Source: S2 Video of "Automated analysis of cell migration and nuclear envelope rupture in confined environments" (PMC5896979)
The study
The authors write a MATLAB program that finds constrictions in a microfluidic device, tracks fluorescent nuclei and scores their passage and nuclear envelope integrity, and they compare it with manual analysis by trained observers.

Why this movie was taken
It is the "test" sequence (Image sequence 2) for the program. BT-549 human breast cancer cells carry a mock (empty vector) control; the companion S1 Video shows cells overexpressing lamin A. Green is NLS-GFP according to the caption, a reporter normally held inside the nucleus (the methods also mention NLS-RFP for these cells, so the exact label is slightly unclear). Grey is the transmitted light (DIC) image. One panel, one section of the device: round pillars form three rows of constrictions, 2 µm wide here. A serum gradient is set up across the constrictions; its direction in the frame is not stated. 20× objective; BT-549 images were taken every 10 min, 114 frames. No clock or scale bar is visible.

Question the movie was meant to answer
Which nuclei enter the constrictions, do they get through, and how long does each attempt take?

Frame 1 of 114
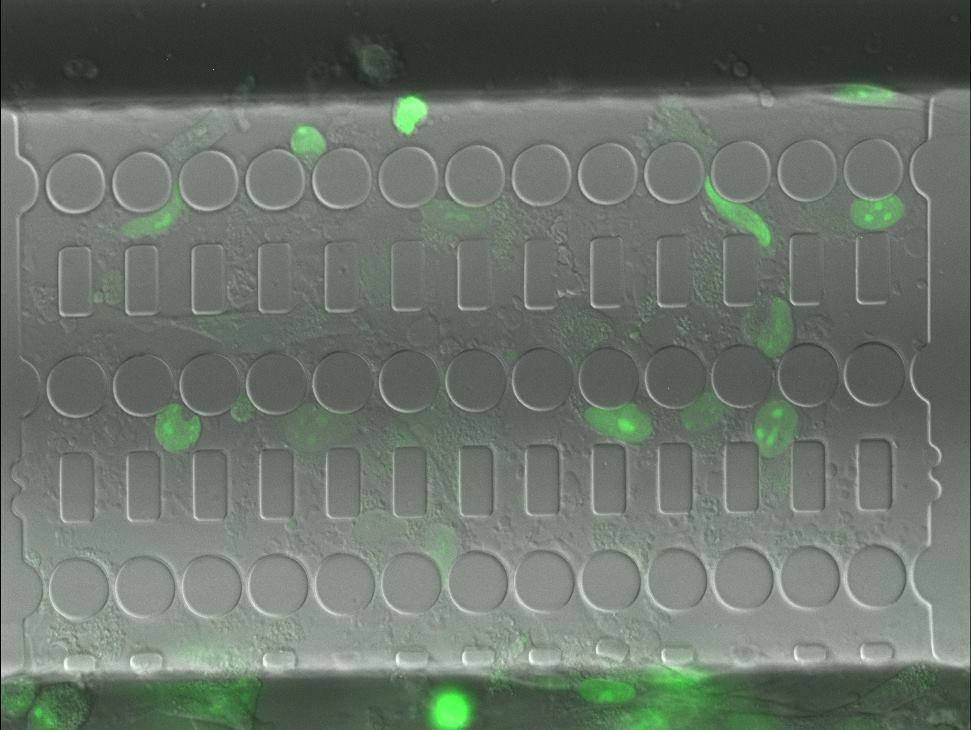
These BT-549 breast cancer cells are crawling through a barrier that tests their largest, stiffest organelle. Cytoplasm can thread a 2 µm gap between pillars, but the nucleus must deform, pulled or pushed by actomyosin while lamins and chromatin resist. NLS-GFP is imported through nuclear pores and held behind an intact envelope, so it marks nuclear shape, and its spill into the cytoplasm would report rupture. These mock controls keep their native lamin A level, the baseline against which overexpression is compared. A serum gradient should bias migration across the rows.

The cells have already entered the device, with nuclei between all three rows. The clearest squeeze is at the top row, where one nucleus is drawn into a thin, curved rod with one end still in the gap; another on the opposite side of the device is similarly bent. At the middle row, a nucleus narrows to a point toward a gap, while others rest rounded beside pillars, several with bright spots that are probably nucleoli. Reporter level varies widely, so the dim nuclei may simply express little; faint signal in some cell bodies could be leakage, but one frame cannot show it. Nor can it show whether the deformed nuclei are advancing, stalled or backing out.

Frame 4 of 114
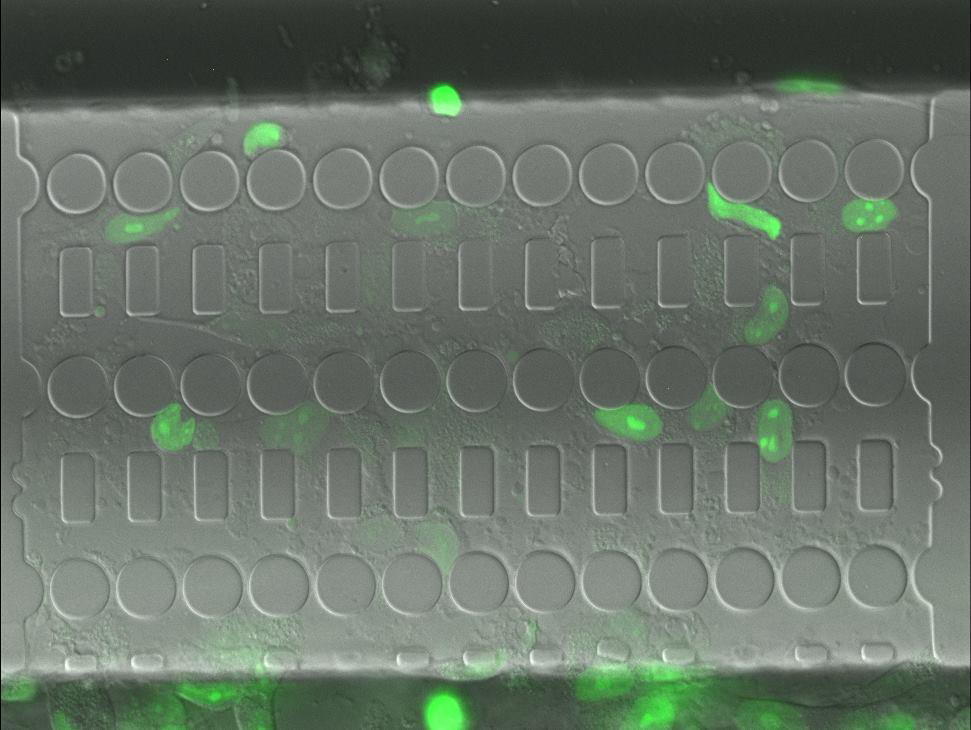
Over about 30 minutes, one nucleus comes free of the barrier while another stays caught. At the top row, the nucleus on the left draws its thin tail out of the gap and settles, still tapered, in the wider space toward the middle row. Because its entry was not recorded, this may be a finished passage or a retreat. Its opposite number on the right keeps one tip in the gap while its body bends and kinks, with a fan of cytoplasm, probably the same cell's, spread beyond the pillars. Force is evidently reaching that nucleus, but its transit is stalled.

The nucleus that narrowed toward a middle-row gap has backed away and rounded its tip, so touching a constriction does not commit a cell. The notched nucleus nearby keeps its indentation. In the open space before the top row, a nucleus slides along the pillars, reshaping every 10 minutes. The freed and trapped nuclei keep their reporter, giving no clear sign of rupture.

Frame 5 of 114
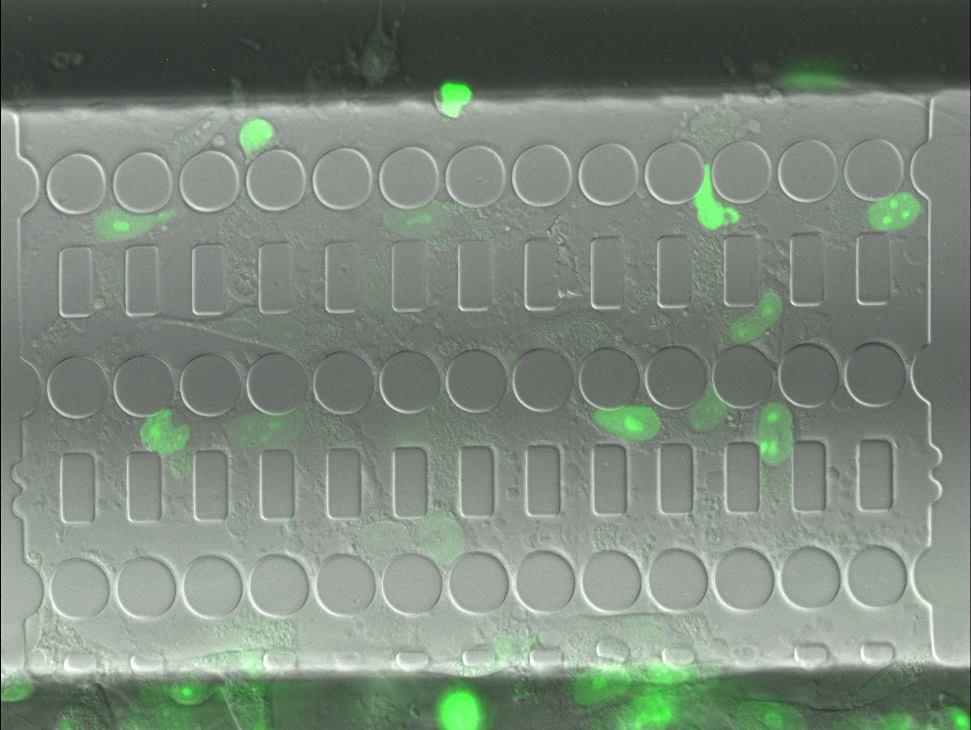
The caught top-row nucleus is being redistributed toward its gap, so "stalled" was too strong. In 10 minutes its long trailing arm collapses into a bulb just below the opening, while a thin tip reaches farther between the pillars. Beyond them, the cytoplasmic fan gathers into a compact, blebbed mass over the same gap. If this is one cell, it is probably contracting on both sides of the barrier, with pulling from ahead, rear squeezing or both drawing the nucleus in. The bulk has not passed.

A small ring-like lobe remains behind, perhaps a nuclear fold or bleb, or reporter-filled cytoplasm around a vacuole. The bulb's brightness probably reflects thicker, more compact material. No clear flood of NLS-GFP into the cytoplasm indicates rupture.

Elsewhere, the nucleus before the top row rounds up without entering, and those between rows mainly shift sideways, suggesting cells explore along the barrier as well as across it.

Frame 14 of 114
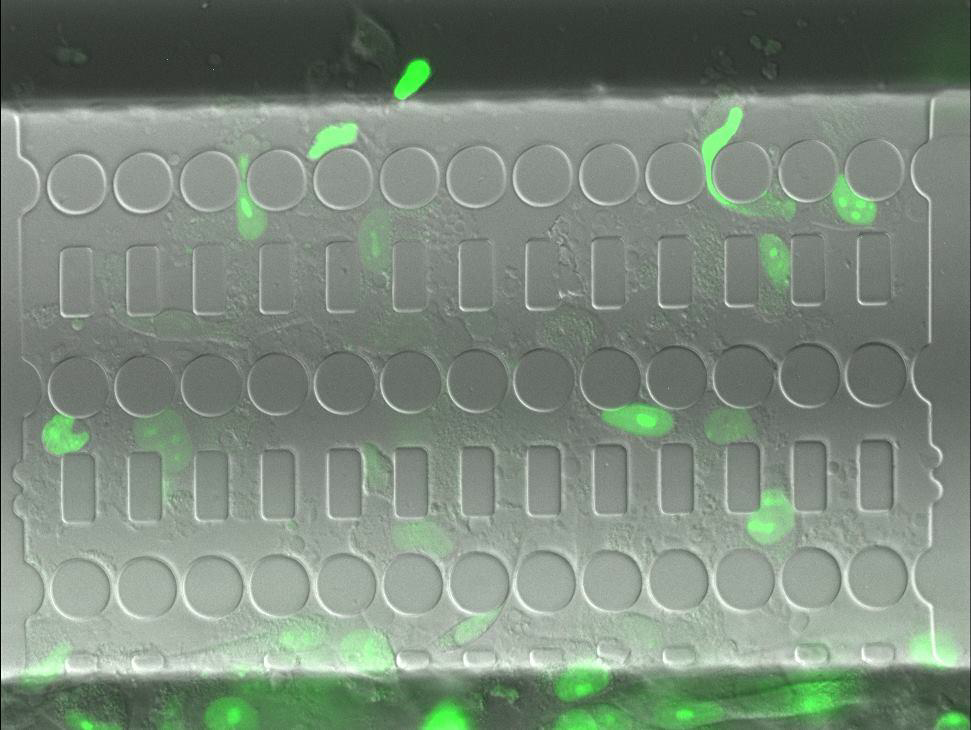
The caught top-row nucleus is finally getting most of its bulk through, but by back-and-forth movement rather than steady advance. Over 90 minutes it re-lengthens behind the gap, slips back, pushes in again, then in the last 20 minutes shifts much of its volume beyond the pillars, trailing a thin tail. This fits fluctuating actomyosin force against a nucleus that yields slowly and partly recoils. Dim reporter beside the tail could be leaked NLS-GFP or a thin nuclear remnant; brightness alone cannot decide.

The nucleus freed earlier crawls along the row and threads a strand into a different gap within the last 10 minutes, making its earlier release more likely a retreat. Its neighbour with several nucleoli probes another gap. A middle-row nucleus also enters partway, then withdraws. These attempts all point toward the open space beyond the top row, which I earlier called "before" it, although one nucleus there probes the opposite way and backs out.

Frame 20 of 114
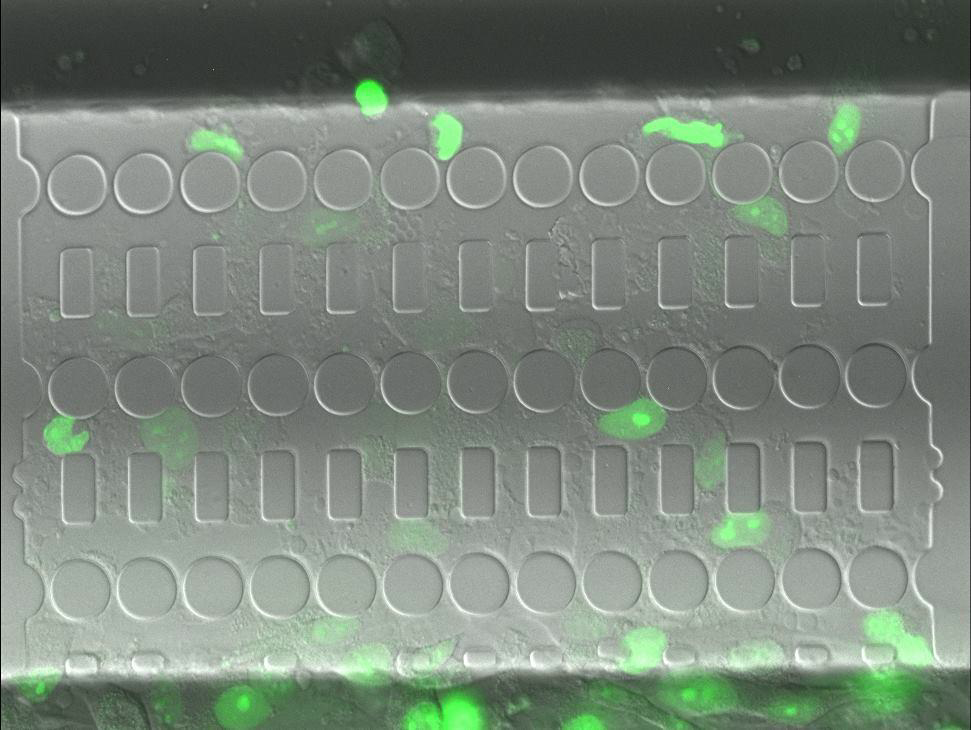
Three nuclei clear the top row within an hour, all toward the outer space, but on very different schedules. The long-caught nucleus pulls its tail free over roughly 40-50 minutes, ending an attempt of well over two hours. The nucleus that had just threaded a strand gets nearly all its bulk across in the next 10-20 minutes. The one with several nucleoli near the side wall backs off its probe, then re-enters, becomes an hourglass and is out about 30 minutes later. Its last half crosses within 10 minutes, suggesting resistance falls once the widest part is through and elastic recoil helps.

Behind the slow nucleus, the dim reporter follows through the gap, as trailing cytoplasm would. That favours leaked NLS-GFP over a nuclear remnant, though strong expression could also spill some. All three nuclei remain reporter-rich, arguing against large, lasting rupture.

No middle-row nucleus crosses; one slides away between the rectangular posts, while the notched nucleus stays put.

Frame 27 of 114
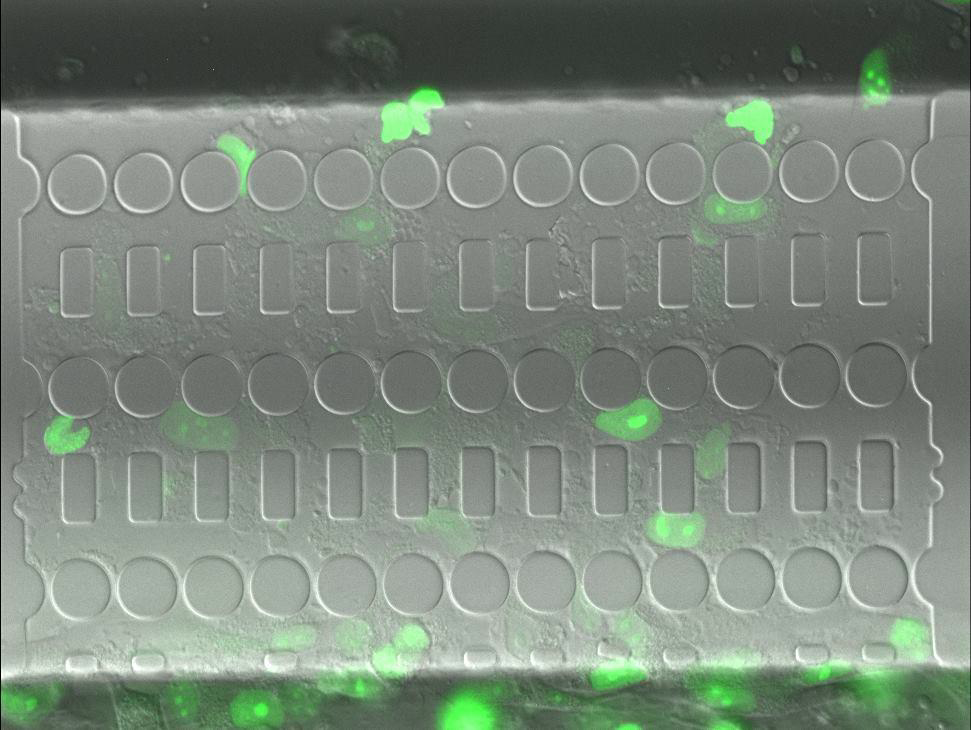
Clearing the top row does not commit these cells: over about 70 minutes, one moves on, while others turn back or linger. The nucleus with several nucleoli leaves the pillar area and enters the open channel, finishing its escape. The long-caught nucleus, which I reported as free, threads a bright tail back into its gap within 10 minutes, then withdraws it in the next 10 to 20. It later folds from a rod into a compact, lobed mass, probably as tension along the cell is released. A faint reporter strand still runs through that gap, fitting cytoplasm anchored on the far side that could have pulled the tail back. The nucleus itself stays bright, so major rupture remains unlikely.

Farther left, the nucleus that crossed outward nearly two hours ago turns back on the same gap: it lies curved over the pillar, slowly works a tip in and now extends a thin strand inward. One cell therefore changes direction within a few hours, and any serum bias is loose. Two bright nuclei converge until they touch, without evidence of fusion.

Between the rows, a nucleus with two nucleoli slides about one pillar spacing sideways; none crosses the middle row.

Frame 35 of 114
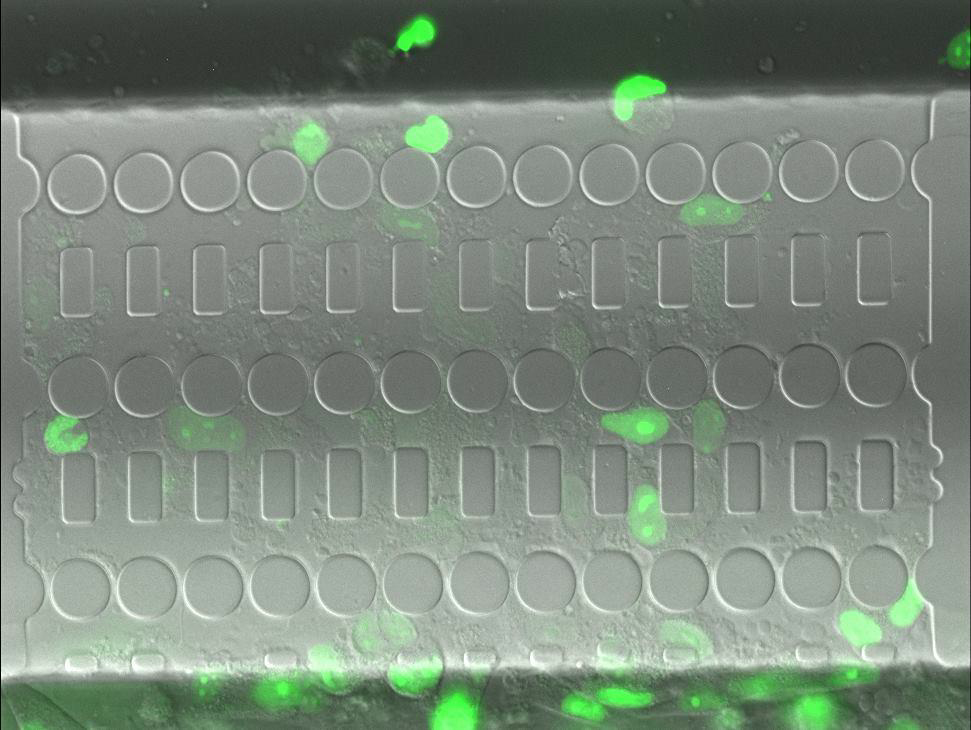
The barrier proves reversible for the top-left nucleus that had crossed outward and was extending a strand back inward. It becomes an hourglass and pops into the space between the rows within about 20 minutes, now carrying a bright, ragged knob on one side. The knob points toward the neighbouring gap and enters it first; the nucleus is outside again by about 30 minutes after that. The slow part is getting a tip in; once the nucleus is halfway, it finishes in about 10-20 minutes. This third passage suggests the cell repolarises rather than following one fixed cue. Its total reporter stays within about 5% across the outward squeeze, so there is no large loss, though faint signal beside it as it emerges may be a brief NLS-GFP leak.

The long-caught nucleus finally leaves its gap and glides sideways, curved around rounded, faintly labelled cytoplasm, so its anchorage has probably let go. The touching pair separates, one entering the open channel, confirming they did not fuse.

Deeper in, the two-nucleoli nucleus turns lengthwise between the rectangular posts. By the side wall, a bright nucleus begins entering the bottom-row gap, while the middle row remains uncrossed.

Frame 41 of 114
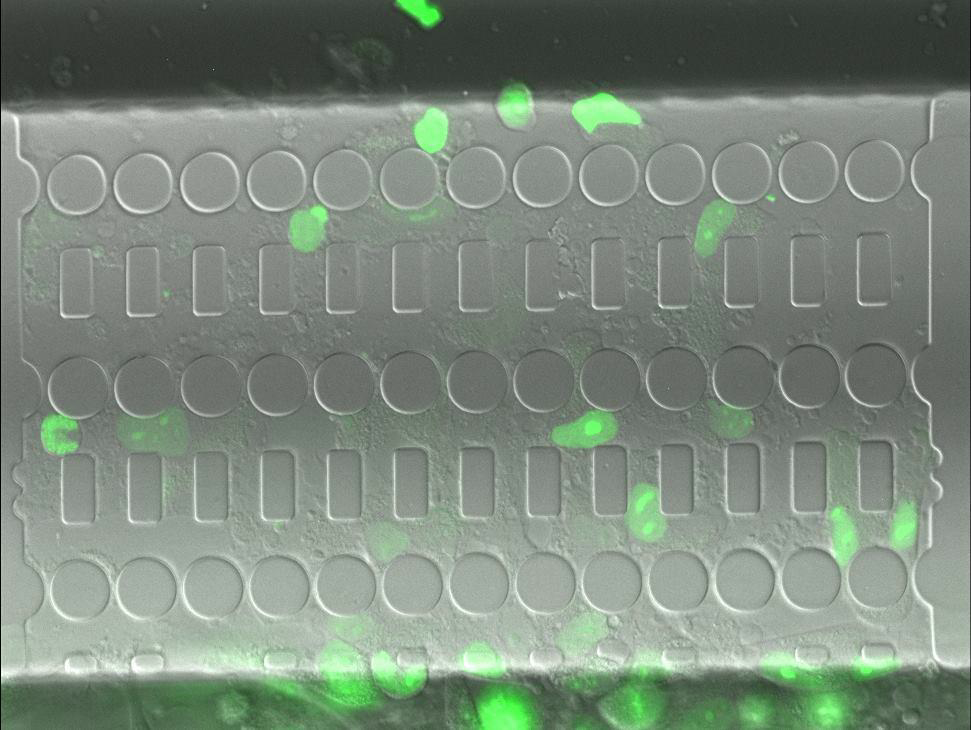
At the bottom row, two bright nuclei flanking the last pillar cross inward almost together. Their tips sit in neighbouring gaps for about 20-30 minutes, then both become hourglasses and are through within the last 10-20 minutes. A slow entry and quick finish fit resistance peaking before the widest part passes. Both look paler once through, but their summed reporter is no lower than while squeezed, so flattening and less clipping of a very bright signal explain the change better than rupture. Faint reporter in the cytoplasm ahead leaves room only for a small leak. A dim nucleus farther along the row also crosses inward.

At the top left, the repeatedly crossing nucleus re-enters through the gap it just left: it is outside, an hourglass 10 minutes later and inside 10 minutes after that. Its bright knob, which led on the way out, now trails, so it is probably a bleb or unrelaxed fold rather than a fixed front. With cells entering from both sides, serum bias remains weak.

The long-caught nucleus glides along the outer edge, where a rounded labelled cell arrives beside it. Nuclei near the middle row only slide sideways or stay put.

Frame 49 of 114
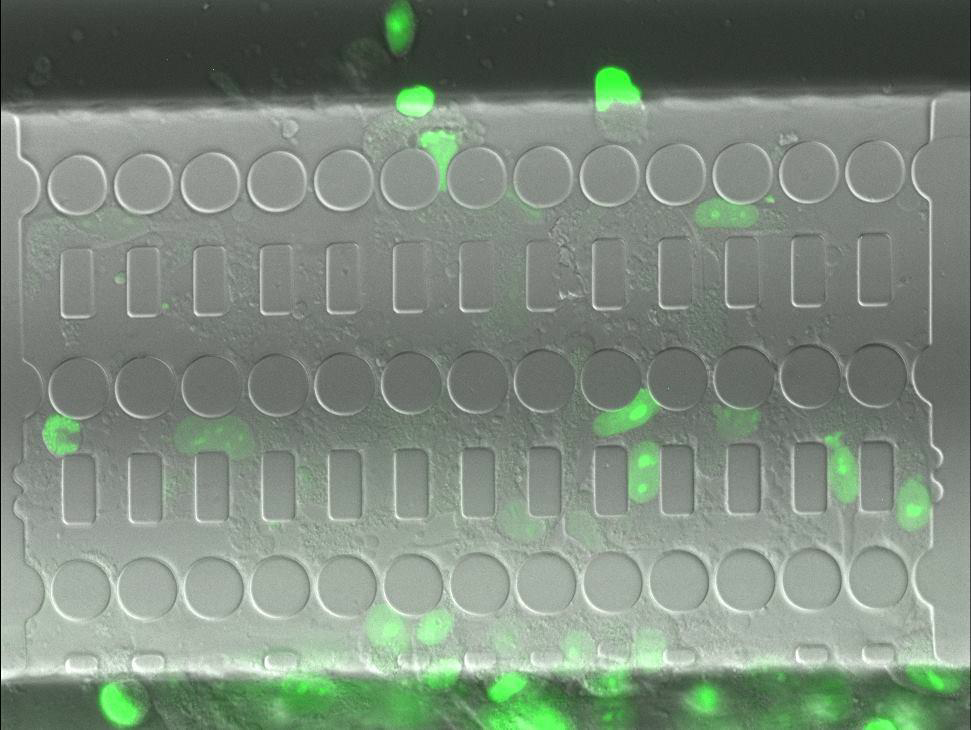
The repeatedly crossing nucleus reverses again and is nearly outside. It slides along the inner side of the top row, lingers with a tip at a gap two openings over for about 20-30 minutes, becomes an hourglass, then moves most of its bulk across in 10 minutes. The small lobe I described as trailing now leads, first beside one gap and then into the next. It may be a soft nuclear protrusion that eases entry. Vesicle-rich cytoplasm already lies beyond that gap; if it belongs to this cell, it could be pulling. The nucleus stays reporter-rich, so the crossing shows no large rupture.

The bottom-row pair moves deeper and retains its reporter, with one nucleus between posts carrying a small knob at its front. This weakens the case for lasting rupture, though brief leakage remains possible. Other nuclei reach that row's outer side.

At the middle row, a bright nucleus turns a narrowed tip to a gap without crossing.

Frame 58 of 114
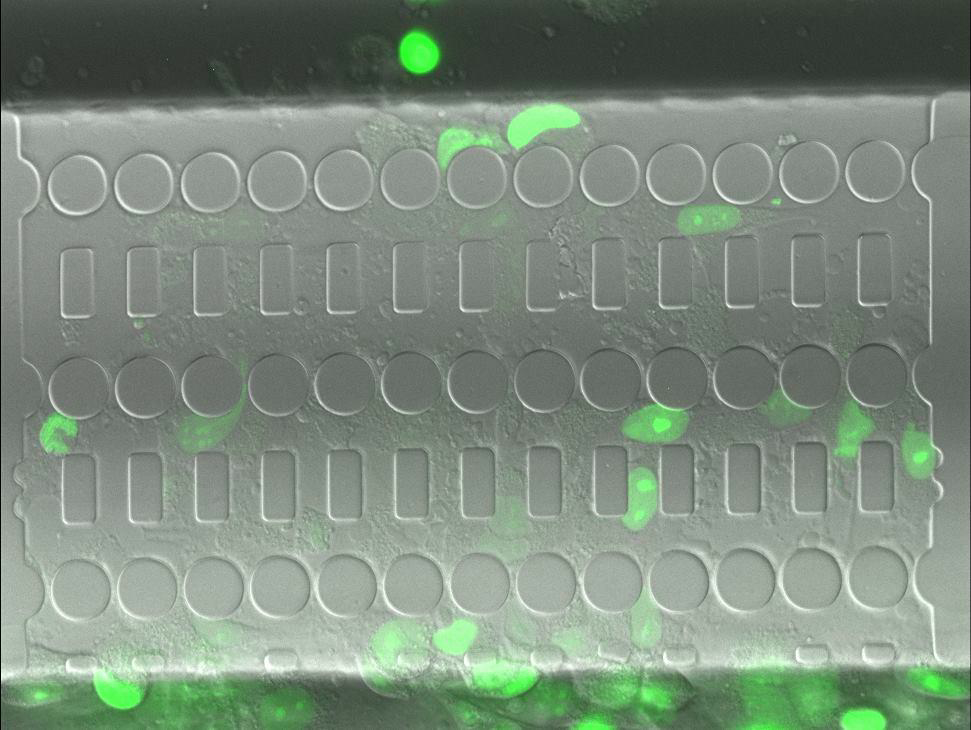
The middle row, still uncrossed, now meets more attempts, but getting a tip into a 2 µm gap remains the limiting step. The knobbed nucleus that came through the bottom row slides up from between the posts, narrows into a middle-row gap, then pulls back and widens within 10 minutes. The small knob trails during the sideways slide, so it does not mark a fixed front. On the left, a pale nucleus turns lengthwise and threads a strand into another gap over the last 10-20 minutes. The nucleus that had pointed at this row backs off and rounds up. At the bottom row, another nucleus begins stretching into a gap.

The repeatedly crossing nucleus clears the top row within 20 minutes, rests outside, then turns a tip back toward the same gap, fitting repeated repolarisation. Its bright neighbour, still bent around rounded cytoplasm, glides closer.

A strongly labelled cell rounds into a sphere and drifts into the channel. It may be detaching or entering mitosis, when NLS-GFP would fill the cell, but no division is visible.

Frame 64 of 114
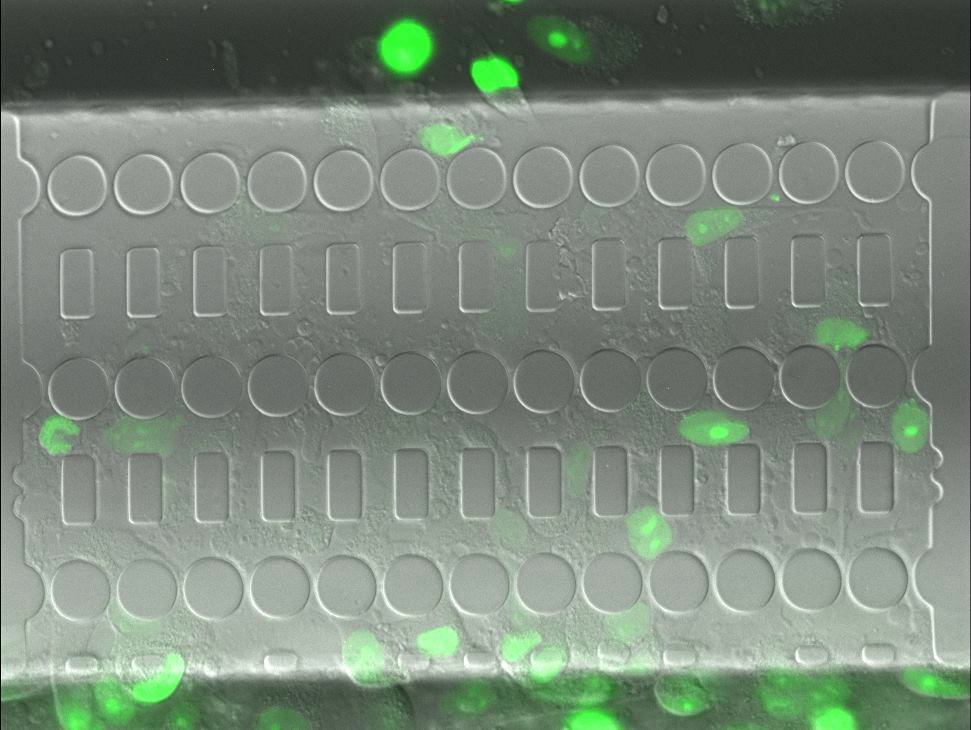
The middle row is crossed for the first time, while three other nuclei that had a tip in a gap back out. The nucleus near the right wall, which had probed and retreated, lengthens over about 30 minutes, becomes a thin strand through the gap, then has most of its bulk across 10 minutes later. It keeps its reporter. A dim signal left below is probably its pale neighbour, which had slid toward that gap, rather than leaked NLS-GFP.

The repeatedly crossing nucleus, contrary to my cue that it was re-entering its old gap, swings around the pillar into the next one. Its tip swells beyond the constriction, yet within 10 minutes the whole nucleus is outside again and soon rounds up. An emerged tip is therefore no commitment while the bulk lies behind; contraction of the cell body outside, with elastic recoil, probably reverses it.

The pale middle-row nucleus and the bottom-row stretcher also withdraw. The long-caught nucleus reaches the channel, completing its escape, and the sphere there still shows no division.

